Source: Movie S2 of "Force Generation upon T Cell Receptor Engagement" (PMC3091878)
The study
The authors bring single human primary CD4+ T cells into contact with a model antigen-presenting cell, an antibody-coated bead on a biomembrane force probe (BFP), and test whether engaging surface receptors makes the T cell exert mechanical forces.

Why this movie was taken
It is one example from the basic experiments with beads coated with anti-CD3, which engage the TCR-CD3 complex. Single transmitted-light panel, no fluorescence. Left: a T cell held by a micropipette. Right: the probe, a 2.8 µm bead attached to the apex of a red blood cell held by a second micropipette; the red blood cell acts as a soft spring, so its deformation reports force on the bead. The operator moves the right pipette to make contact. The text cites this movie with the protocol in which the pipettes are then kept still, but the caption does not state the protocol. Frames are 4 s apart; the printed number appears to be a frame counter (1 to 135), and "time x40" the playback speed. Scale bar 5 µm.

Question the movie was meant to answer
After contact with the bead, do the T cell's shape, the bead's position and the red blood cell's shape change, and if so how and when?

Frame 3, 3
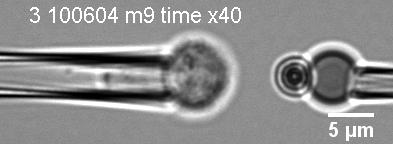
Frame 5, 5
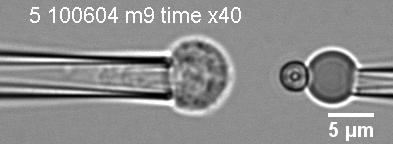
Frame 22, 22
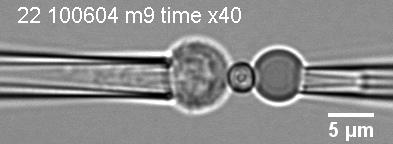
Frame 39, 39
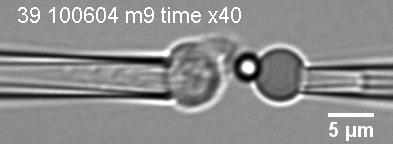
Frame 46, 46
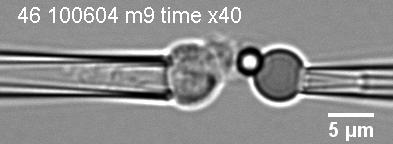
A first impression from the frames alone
The bead is thrown off axis, in height as well as sideways, before any protrusion is visible and while a clear gap separates it from the cap. Seen: at 27 and 31 the cap is still smooth and round. A bright gap lies between cap and bead, yet the bead has changed focus strongly (27), moved well off axis (31) and changed focus in the opposite sense (35), then back again (39). The red blood cell stays round and in focus. A visible lobe appears on the shoulder only by about 33 to 35. Inference: something too thin or too far out of plane to see moves the bead, such as a fine lamella or filopodium, and it acts from changing directions. Sideways and height reversals together could mean that the bead orbits the probe axis rather than receiving one shove. If so, the first mechanical output is a mobile, steering push, and an axial force readout would largely miss it. A passive wander of a loosely seated bead is the main rival.

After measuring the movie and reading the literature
Early T cell push knocks the bead off axis
About 40 s after touching an anti-CD3 bead, the T cell compresses the probe slightly and the bead then tips sideways by up to about 2.4 µm and changes height, probably pushed by a thin protrusion that becomes visible only a few frames later; the authors themselves report this buckling.

What cannot be tested comes first: this cell carries no label, there is no z-stack, and the paper has no uncoated-bead movie. What pushes the bead in frames 24-29 is therefore inferred.

What is seen is real. After about 40 s of quiet contact with the anti-CD3 bead, the bead moves up to 2.4 µm off axis with several sideways reversals (frames 21-44). Its core turns from grey to saturated bright (27-29), dark (34-35) and bright again (39-48), while the red cell rim and pipettes barely change, so the microscope was not refocused. Before contact the bead was steady to 0.3 px. How far it moved in height is not settled: a geometric estimate near 2 µm works here, but the same relation is absent in Movie S1.

The first reader's account needs correcting. The probe shortens by up to 0.3 µm as the sideways motion begins, so a pure sideways throw is not the first sign. The gap is small and made largely of overlapping halos, and the cell's halo is dim facing the bead at frames 25 and 28. Faint material lies beside the bead by 30-32. The path does not circle the probe axis.

The simplest explanation is that a thin, pale protrusion starts to push and the bead-on-red-cell column buckles. Compression followed by a large tip with focus reversal occurs in 2 of 2 static anti-CD3 movies, this one and S1. In S4 a smaller shift, about 0.5 µm, precedes a visible strand. LifeAct in S6 shows a narrow actin spike where DIC shows only a faint link. Against a general rule, S6 and S8 show early actin growth with almost no sideways bead motion; S6's probe was stepped back and S8's bead also bound CD18. The anti-CD18 movie has no large swing, but its bead drifts up to 3 px and slowly changes brightness, so passive motion keeps about 10%.

The source paper reports the event. It describes slight compression, buckling and loss of axial symmetry, gives two causes, and changed protocol because of it. Figure 2A draws the bead pushed off a bent probe, Figure 1B shows the focus changes, and Movie S2's caption is 'Large off-axis deviations of the BFP bead during the pushing phase'. What remains new is descriptive: the order of frames and the focus reversals. Active steering is not shown.

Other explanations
(1) Passive wander of a loosely seated bead, about 10%. For: small 1-2 px excursions at 16-18 in contact; no uncoated control. Against: free bead steady to 0.3 px over five frames, only 20 s; compression and growing separation are not expected of wander; no large swing with anti-CD18 (1 of 1). That control is imperfect: relative dy drifts up to 3 px by frame 28 and match score falls 0.96 to about 0.7 as the bead slowly changes brightness, so slow focus change can occur without a push. Loosening after contact may enlarge the swing. (2) Stage focus or pipette drift, <2%: red cell rim unchanged, pipettes within about 1 px over 21-39. (3) Active steering by the cell, about 5%: reversals exist, but a flexible pusher on an unstable spring gives them too; no orbit round the axis. Filopodium versus lamella cannot be told apart here.

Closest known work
Nearest: PMC3091878 (source, opened): same movie, same event, same explanation. Left as new: only the focus/height reversals and the frame-by-frame order. PMC3029235 (Herant et al. 2011; passages opened): a neutrophil pseudopod pushes zymosan outward before pulling it in; different cell and target, and the passages read give outward distance, not off-axis or height motion. PMC8964576 (BFP review), PMC4779853 and PMC6156151 (synapse actin reviews): search openings only. Searches on BFP buckling and out-of-plane T cell force gave no nearer match; not exhaustive.

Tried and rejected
Geometric height from projected distance worked here (rho -0.89) but failed in S1 (rho -0.04), so no height in microns is claimed. Cap-to-bead edge along the joining line failed (locked at its 14.6 px limit); replaced by a cap circle fit, noisy at 33-36. Shoulder-texture background box overlapped the red cell; frames 20-29 of the shoulder itself are the baseline. S6 red cell template ran into the search edge: its dx values are discarded and only bead y is used. S4 red cell match falls to 0.87 late, so only frames to 60 are used. S7 and S8 tracked to whole pixels. Focus calibration from frames 1-5 not possible (unknown steps, saturated core). Stage refocus, pipette drift and an orbit round the axis were tested and rejected.

